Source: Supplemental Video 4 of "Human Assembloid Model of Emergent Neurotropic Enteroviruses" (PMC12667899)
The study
The authors join human spinal cord/hindbrain organoids (hSpO, made from induced pluripotent stem cells) to 3D cultures of human skeletal muscle (hSkM), so that motor neurons can innervate muscle. They infect these assembloids with poliovirus, EV-D68 or EV-A71 and study what the viruses do.

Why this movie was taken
It is the EV-A71 example in a set with uninfected, poliovirus and EV-D68 assembloids. Virus (10^4 PFU) was added on the hSpO region at day 0, after baseline imaging. Three panels, left to right: day 0, day 2 and day 8, with the same field imaged each time. Images are greyscale transmitted light (apparently bright-field), with no fluorescent marker; movement of the tissue is the readout. Each panel is a separate recording of about 2 min at 37°C, 10x objective, played side by side with a clock in seconds. Acquisition was 14.7 frames/s; the file seems to hold fewer distinct frames. Fields are stated as 931 µm wide; the scale bar length is not given for the video.

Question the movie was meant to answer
How does spontaneous muscle contraction in this field compare between day 0, day 2 and day 8 of EV-A71 exposure?

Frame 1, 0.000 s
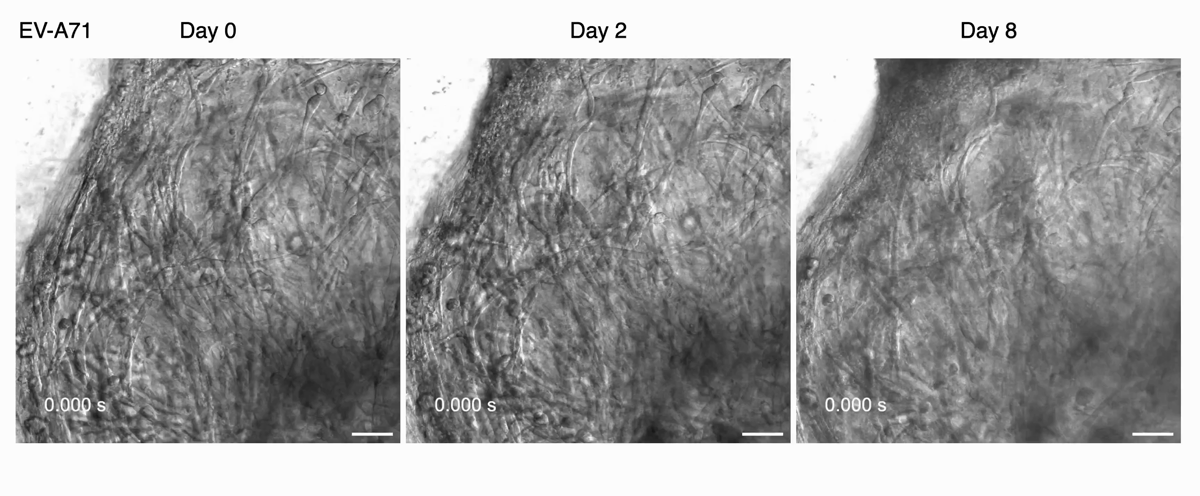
This human motor circuit pairs a spinal cord/hindbrain organoid with skeletal muscle, whose elongated fibres fuse from myoblasts and lie crisscrossed through the gel and supporting cells. In such assembloids, motor neurons send axons into the muscle and release acetylcholine. The fibres depolarise, release calcium from the sarcoplasmic reticulum and shorten, pulling on their neighbours. Cultured myotubes can also twitch without nerve input, so movement reports the output of the whole chain, not of the neurons alone.

EV-A71, a positive-strand RNA virus that usually enters through SCARB2, can infect neurons and, in other models, muscle. Weakening could therefore arise in motor neurons, at the synapse or in the fibres. Day 0 is this tissue's own pre-virus baseline.

At this instant the muscle is structurally intact at all three ages: long, thin fibre-like cells run along the free edge and arc through the interior, and several landmarks recur across the days. Day 2 keeps crisp fibres, with no obvious tissue collapse. By day 8 the fibres are less distinct and the upper margin is denser, which could mean remodelling, thickening or damage, though a focus difference could also soften them. A still cannot show whether any fibre is contracting.

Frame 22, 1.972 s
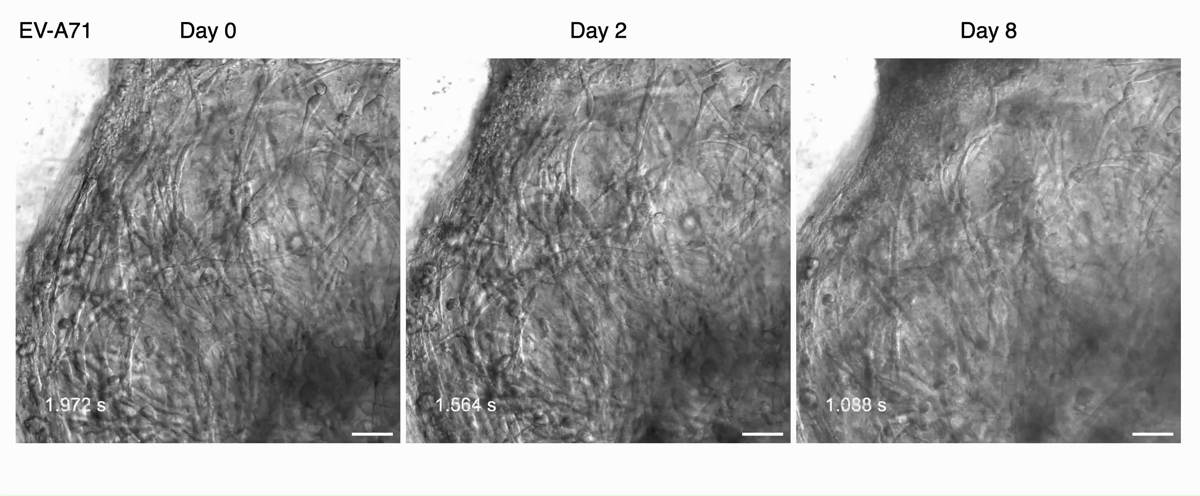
The day 2 muscle opens its recording already contracted and now relaxes. Over its first 1.6 s, the long oblique fibres beside the interior arc, and the tissue drawn in around them, slide back by up to about 3 µm. The rest of that field holds its place, so this is local muscle letting go as calcium returns to the sarcoplasmic reticulum, and not a shift of the whole sample.

The panels are not in step: this stretch covers about 2.0 s of day 0, 1.6 s of day 2 and 1.1 s of day 8. The same oblique fibres are at rest in the day 0 tissue, which has not yet met virus, and nothing moves at day 8. So short a sample says little, because spontaneous contraction is typically intermittent: quiet fibres may simply be between motor neuron bursts. The day 2 relaxation at least shows that muscle two days after EV-A71 exposure can still shorten and recoil.

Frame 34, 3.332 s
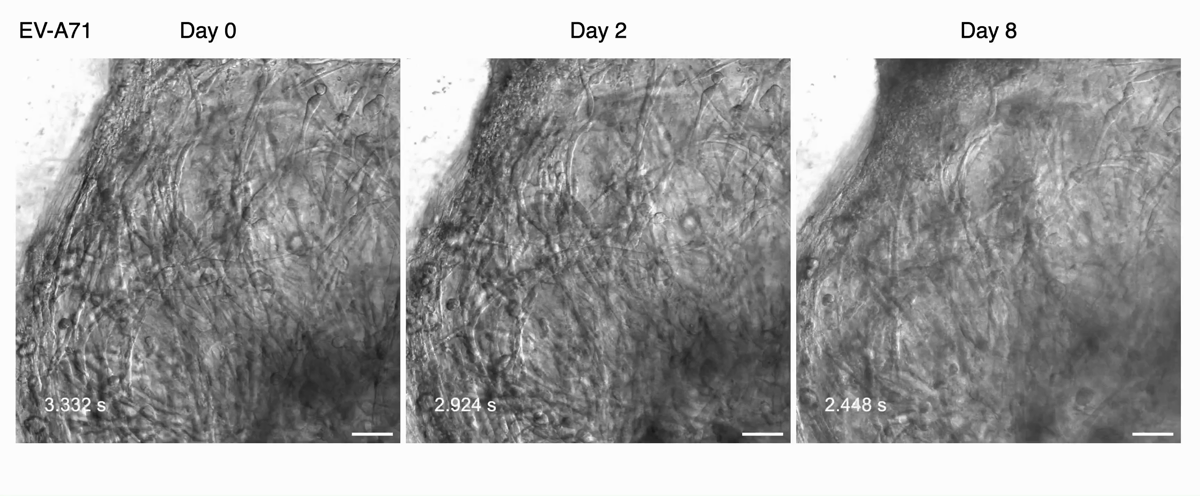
The day 2 muscle finishes relaxing and then contracts again. After a pause of less than a second, the oblique fibres beside the interior arc start to shorten once more at about 2.5 s of their recording, pulling neighbouring tissue toward them. So quick a return suggests a fresh volley of motor neuron firing, or a myotube reaching threshold by itself; movement alone cannot tell these apart.

In other human neuromuscular assembloids, blocking acetylcholine receptors with curare stopped spontaneous contraction, and muscle cultured alone did not contract (PMC12590865), so nerve drive is the likelier cause here.

The corresponding oblique fibres at day 0 stay at rest through 3.3 s, and the day 8 tissue is still. The uninfected baseline can therefore pause for at least that long, and stillness at day 8 cannot yet be counted as lost function.

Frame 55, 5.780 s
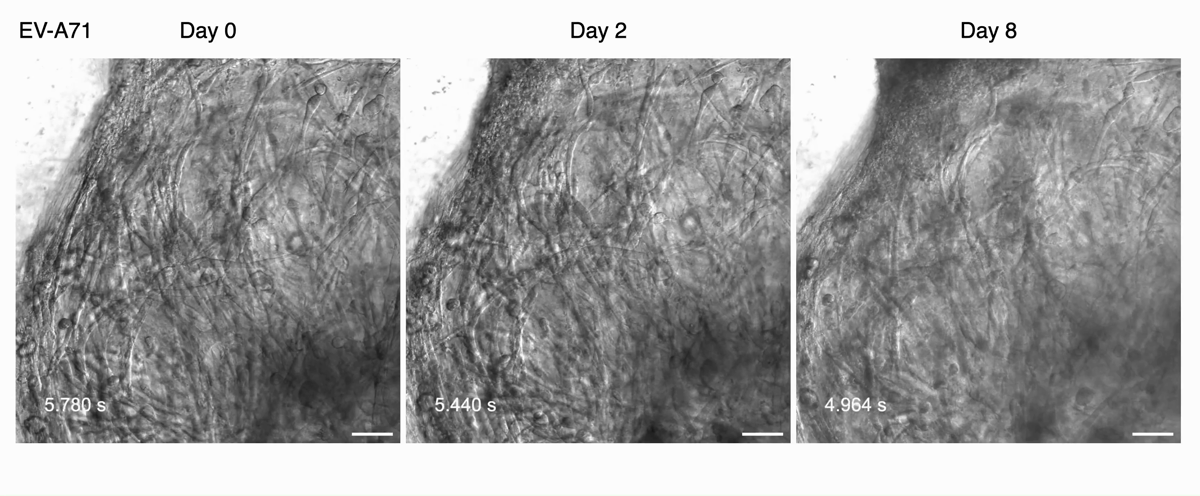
The day 2 muscle holds its new contraction for about 2 s and then lets go. The oblique fibres stay drawn in with partial relaxations between successive peaks, near 3.3 and 4.0 s of their recording, and are nearly back at rest by about 5 s. That pattern fits an unfused contraction, in which the next activation arrives before calcium from the last has been cleared, so pulls run together without becoming smooth.

At day 0, a fibre between the free edge and the interior arc gives a small pulse near 5.5 s, of roughly half a micrometre, while the oblique fibres beyond the arc remain quiet. The uninfected muscle is therefore not wholly silent, but its activity is weak and confined to single fibres so far.

The day 8 tissue shows no comparable pull. After less than 5 s of its recording, that could still be a pause.

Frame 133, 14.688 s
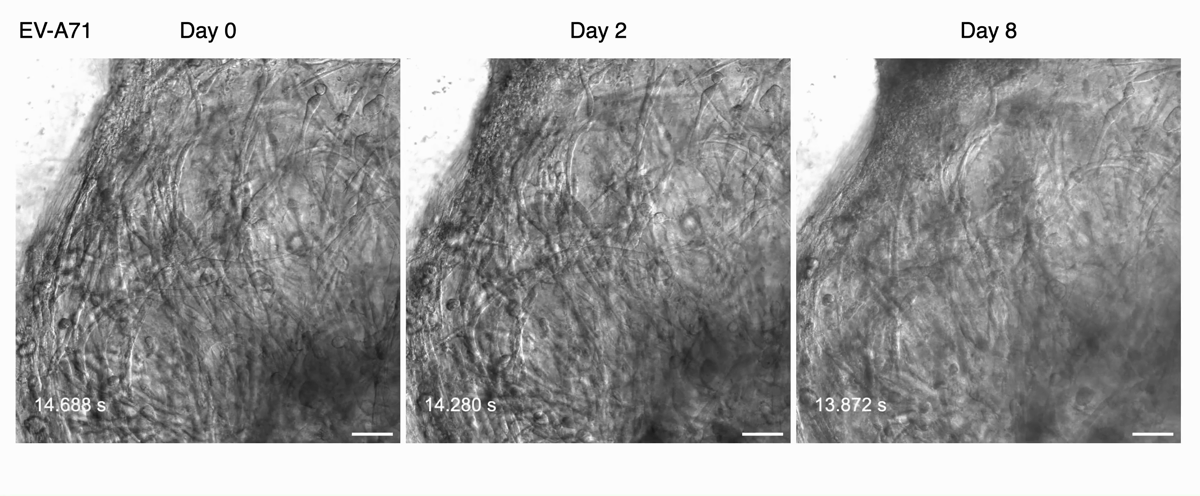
The pre-virus muscle now contracts clearly. At about 10.6 and 12.4 s of the day 0 recording, a strand running between the interior arc and the ring-shaped cell is pulled along its length by about 2 µm and recoils, each time within a second or so. The fibres beside it scarcely move, so a single fibre or small bundle is being activated. The dense, dark part of the tissue also gives small pulls.

At day 2, the oblique fibres shorten by a little over 2 µm at about 8.8 s, and bowed fibres along the free edge shift at nearly the same time. One burst probably recruited both groups, or one pulled the other through the gel. The oblique fibres are shortening again as this stretch ends.

With contraction now seen before virus and at day 2, the baseline is a usable one. The day 8 fibres make no such movement over the same stretch.

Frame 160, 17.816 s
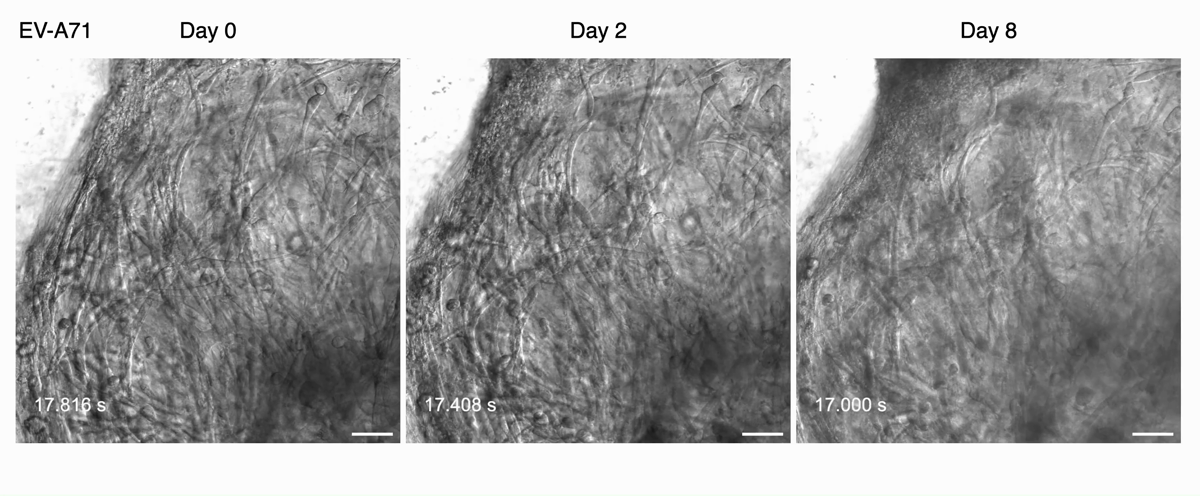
The day 2 muscle makes its strongest contractions so far. At about 14.6 and 17.1 s, the oblique fibres shorten and draw in the tissue around them by about 3.5 µm, each pull lasting 0.7 to 1.0 s at half height and recoiling fully. Movement spreads from these fibres toward the free edge and into the dense part of the tissue, as force passes through the shared gel or as linked fibres fire together.

At day 0, the interior strand pulls twice more, near 14.9 and 16.5 s, again with little effect on its neighbours. Contractions this long are slower than an isolated twitch of mature muscle; immature calcium handling or short volleys of nerve firing could each explain that.

The day 8 fibres hold still. A pull of day 2 strength would have been obvious there despite their softer outlines.

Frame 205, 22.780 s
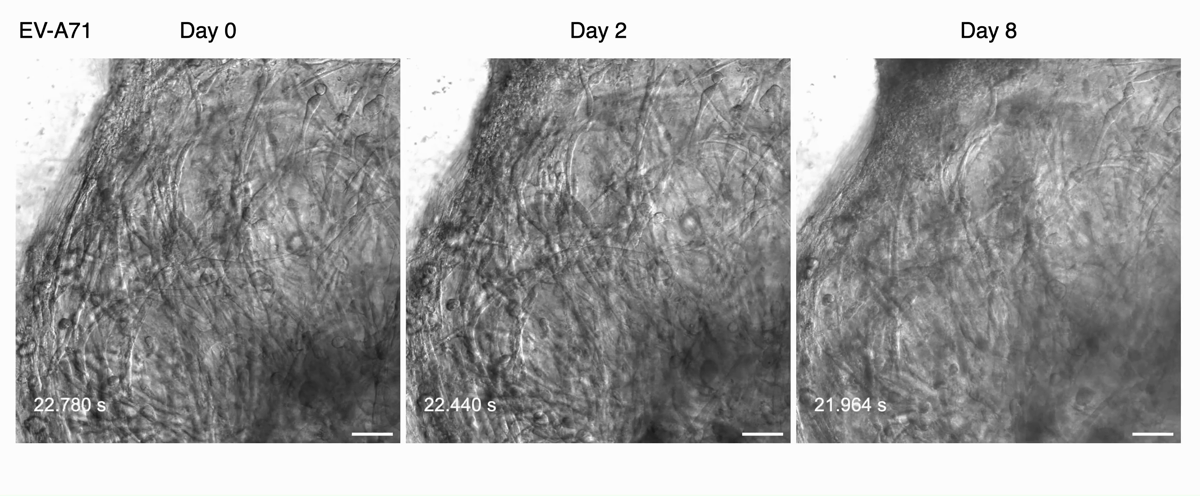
The muscle is between bouts. At day 2, the oblique fibres finish relaxing soon after 17 s and then rest for more than 4 s, with only small shifts of the fibres along the free edge. The strong pulls before this therefore come in groups separated by rest, as expected if motor neurons fire in bursts.

At day 0, the oblique fibres are still at rest. The dense, dark part of the tissue makes a slow pull that peaks near 21.5 s and lasts about 1.6 s, and the interior strand begins to move again as the stretch ends. Different parts of the pre-virus muscle thus act at different times, which points to separately driven fibres and not one synchronous sheet.

The day 8 tissue remains motionless. By now its silence has outlasted the pauses seen at day 2, although the oblique fibres at day 0 have been quiet for just as long.

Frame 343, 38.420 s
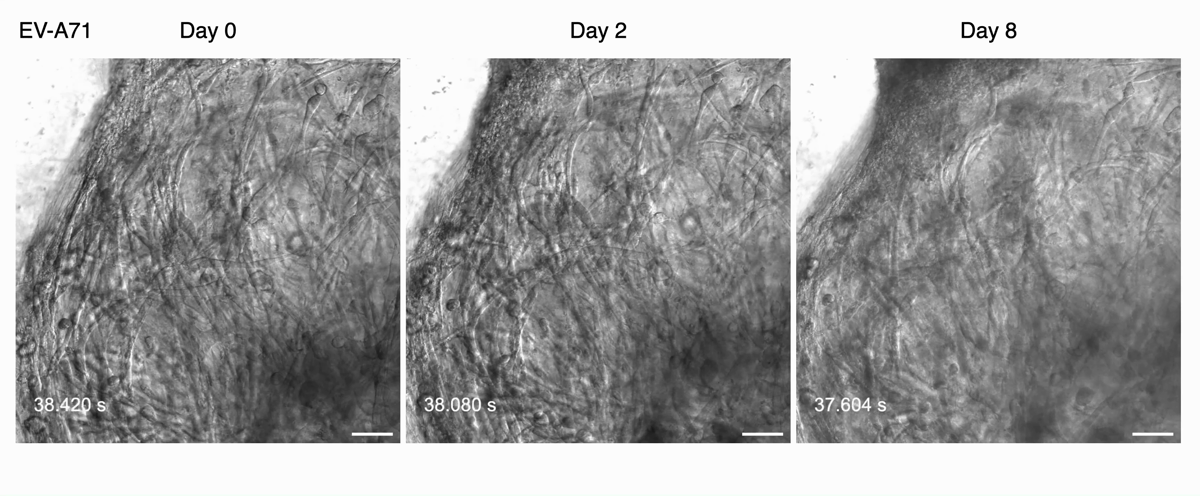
The pre-virus muscle recruits the oblique fibres beside the interior arc for the first time in this recording. At about 25.7, 27.5 and 33.7 s of day 0, they shorten and draw in surrounding tissue by about 2 µm, recoiling within a second. Fibres between the arc and the free edge make a slower pull near 26.7 s. The oblique fibres move in the same pattern as at day 2, so the same contractile group was probably active before virus and two days after it.

At day 2 that group is busy: eight peaks come between about 25 and 36 s, the first three so close that relaxation is incomplete. Repeated motor neuron volleys would give this, though self-firing myotubes could too.

The day 8 tissue stays still for the whole 16 s. The difference now looks real, because both earlier ages contract repeatedly in this time.

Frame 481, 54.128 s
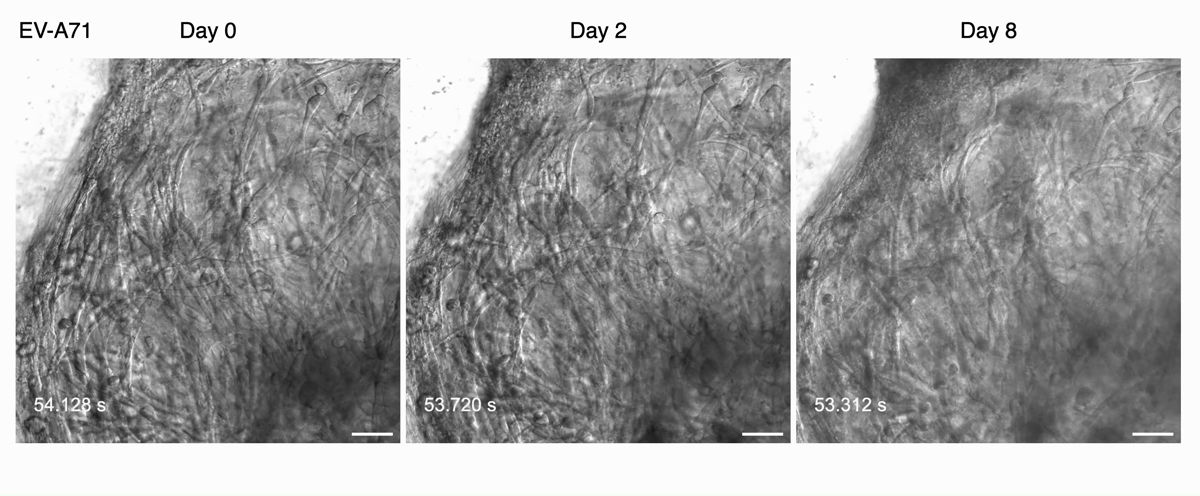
The pre-virus muscle enters its most active bout yet. The oblique fibres contract nine times between about 39.3 and 53.0 s of day 0, at intervals of roughly 1 to 3 s, each time drawing in the surrounding tissue and recoiling. The interior strand moves with most of these pulls, more strongly with some than others, so it may be activated by the same bursts or be dragged along. A cluster after a long quiet spell fits bursting motor neurons.

At day 2, the same group contracts five times, at about 38.7, 40.8, 43.0, 48.0 and 53.7 s, and is at the height of the last pull as the stretch ends. Four of these pulls are larger than those at day 0, so this muscle has not visibly weakened two days after exposure.

The day 8 fibres show nothing similar in almost 16 s.

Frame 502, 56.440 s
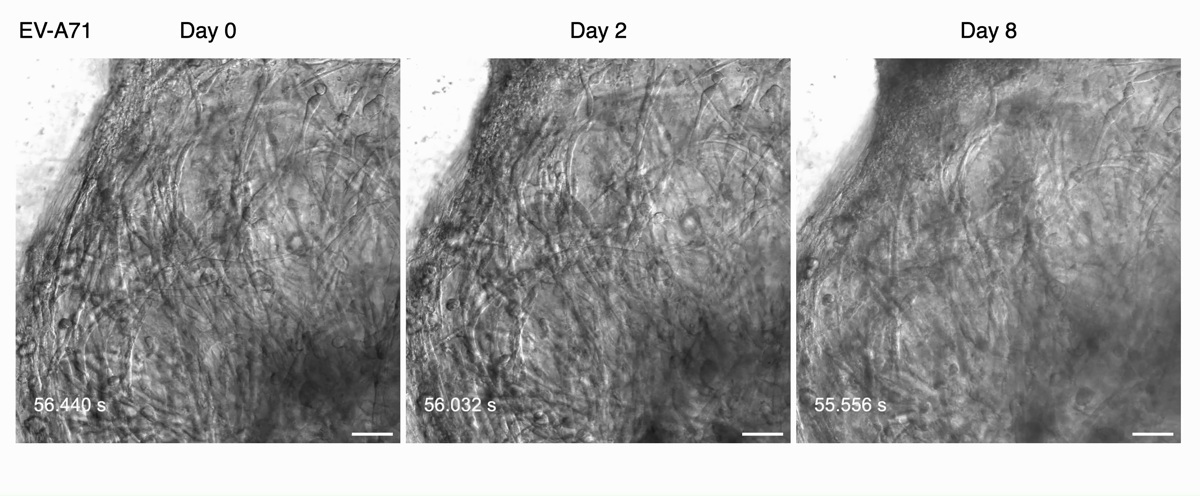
The day 2 muscle relaxes from the contraction under way at 53.7 s but is reactivated before it is fully at rest. Two smaller pulls of the same oblique fibres follow, near 55 and 55.6 s, so the bout ends in a short run of contractions of falling size. Fewer motor neurons firing in each later volley, or less transmitter or calcium released, could explain the decline; nothing here separates them.

The day 0 oblique fibres have gone quiet after their run of contractions, with only a small pull in the dense part of the tissue near 54.6 s. Both ages thus alternate activity with rest, and they do so independently, as separate recordings should.

The day 8 tissue remains still through this stretch.

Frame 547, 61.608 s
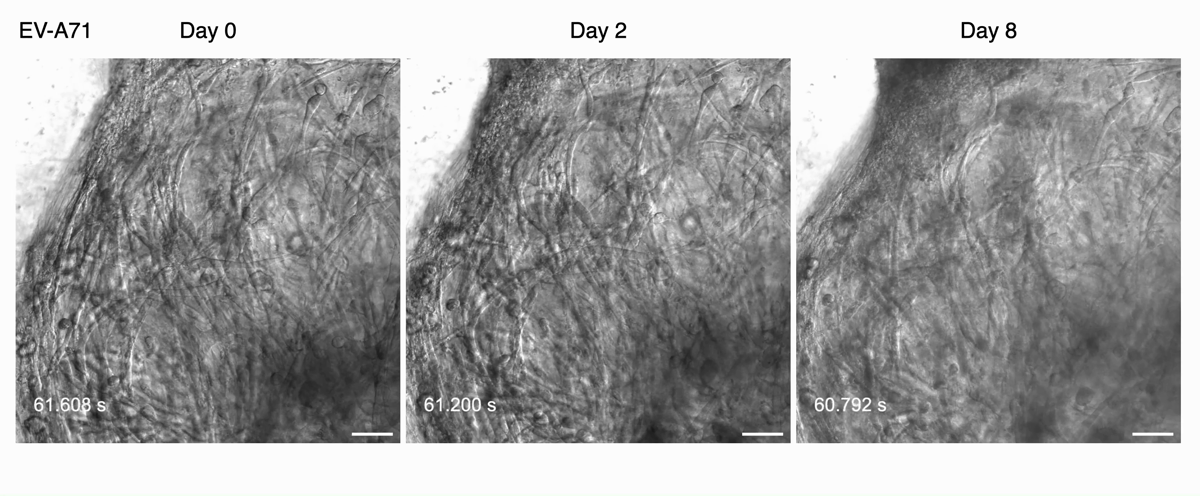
The muscle is mostly resting. At day 0, the interior strand pulls once, near 56.8 s, while the oblique fibres beside the arc stay quiet after their earlier run. The strand can therefore fire without that group, which supports separate innervation or separate self-firing fibres and argues that it is not simply dragged by its neighbours.

At day 2, the oblique fibres settle back fully and rest for about 5 s, with fibres, strand and rounded cells returning to their places. Such complete recoil shows that the muscle still clears calcium and that the gel springs back, with no contracture building up after repeated work.

The day 8 fibres do not move. A rest of this length is ordinary at the other two ages, so this stretch alone adds little to the contrast.

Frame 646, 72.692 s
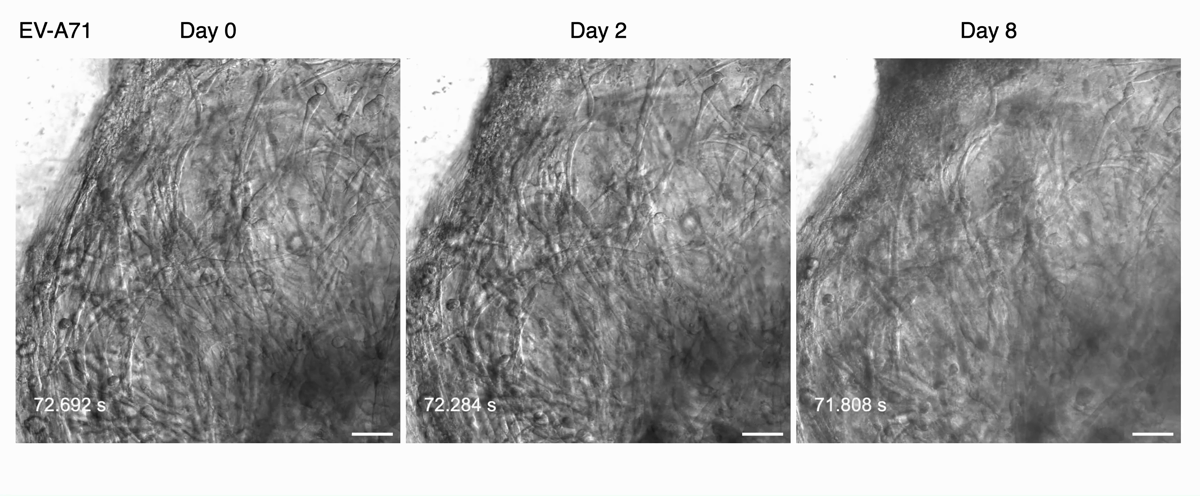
Part of the pre-virus muscle now holds a long contraction. Fibres between the free edge and the interior arc at day 0 draw together from about 62.5 s, peak near 64.4 s, stay partly shortened for several seconds and tighten again near 72.3 s. Repeated activation arriving before full relaxation could sustain such a pull. Beyond the arc, the oblique fibres contract only once, at about 69.0 s, so neighbouring groups again follow different time courses.

At day 2, the oblique fibres contract at about 61.6 and 65.9 s, with full recoil, and are pulling once more as the stretch ends. Each pull also shifts nearby fibres, as expected in a shared gel.

At day 8, the rounded cell near the free edge and the fibres around it stay in place. Active muscle close by should have tugged such passive markers, and none does.

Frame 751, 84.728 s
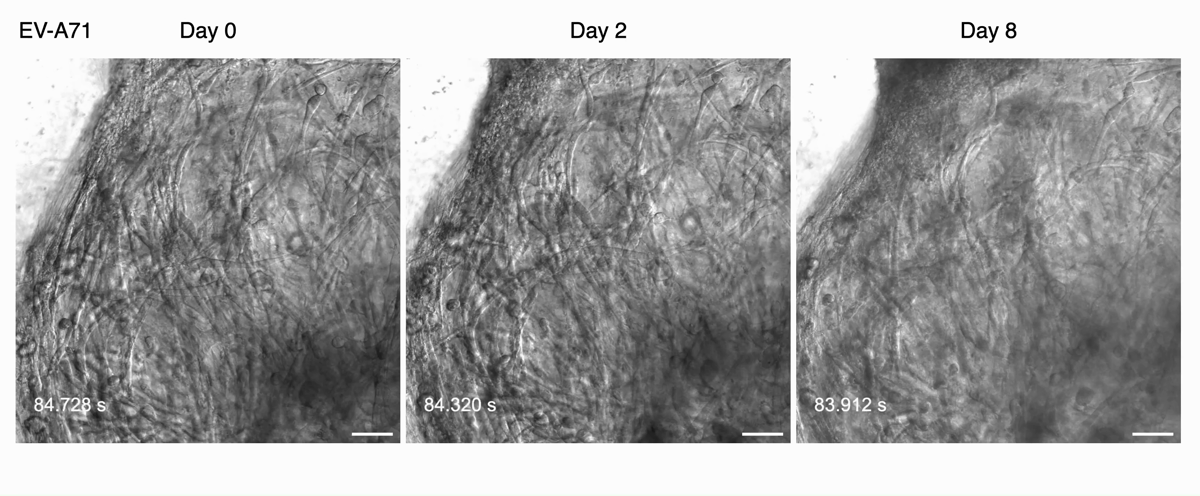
The day 0 muscle shifts its activity to the interior strand, which pulls five times, near 74, 75.5, 79, 80.6 and 84.7 s, while the oblique fibres stay nearly still. Fibres near the free edge join the last pull. The pre-virus tissue thus hands activity from one small group to another, as when motor axons that supply different fibres burst independently.

At day 2, the oblique fibres contract at about 72.4, 74.2 and 82.7 s. Fibres along the free edge shift just after the last of these, either because they fire slightly later or because the pull reaches them through the tissue.

In other cell systems, an enterovirus replication cycle takes hours, so infection should hardly advance within one recording; each panel samples function at one stage. The day 8 stage remains motionless, while both earlier ages have now contracted many times.

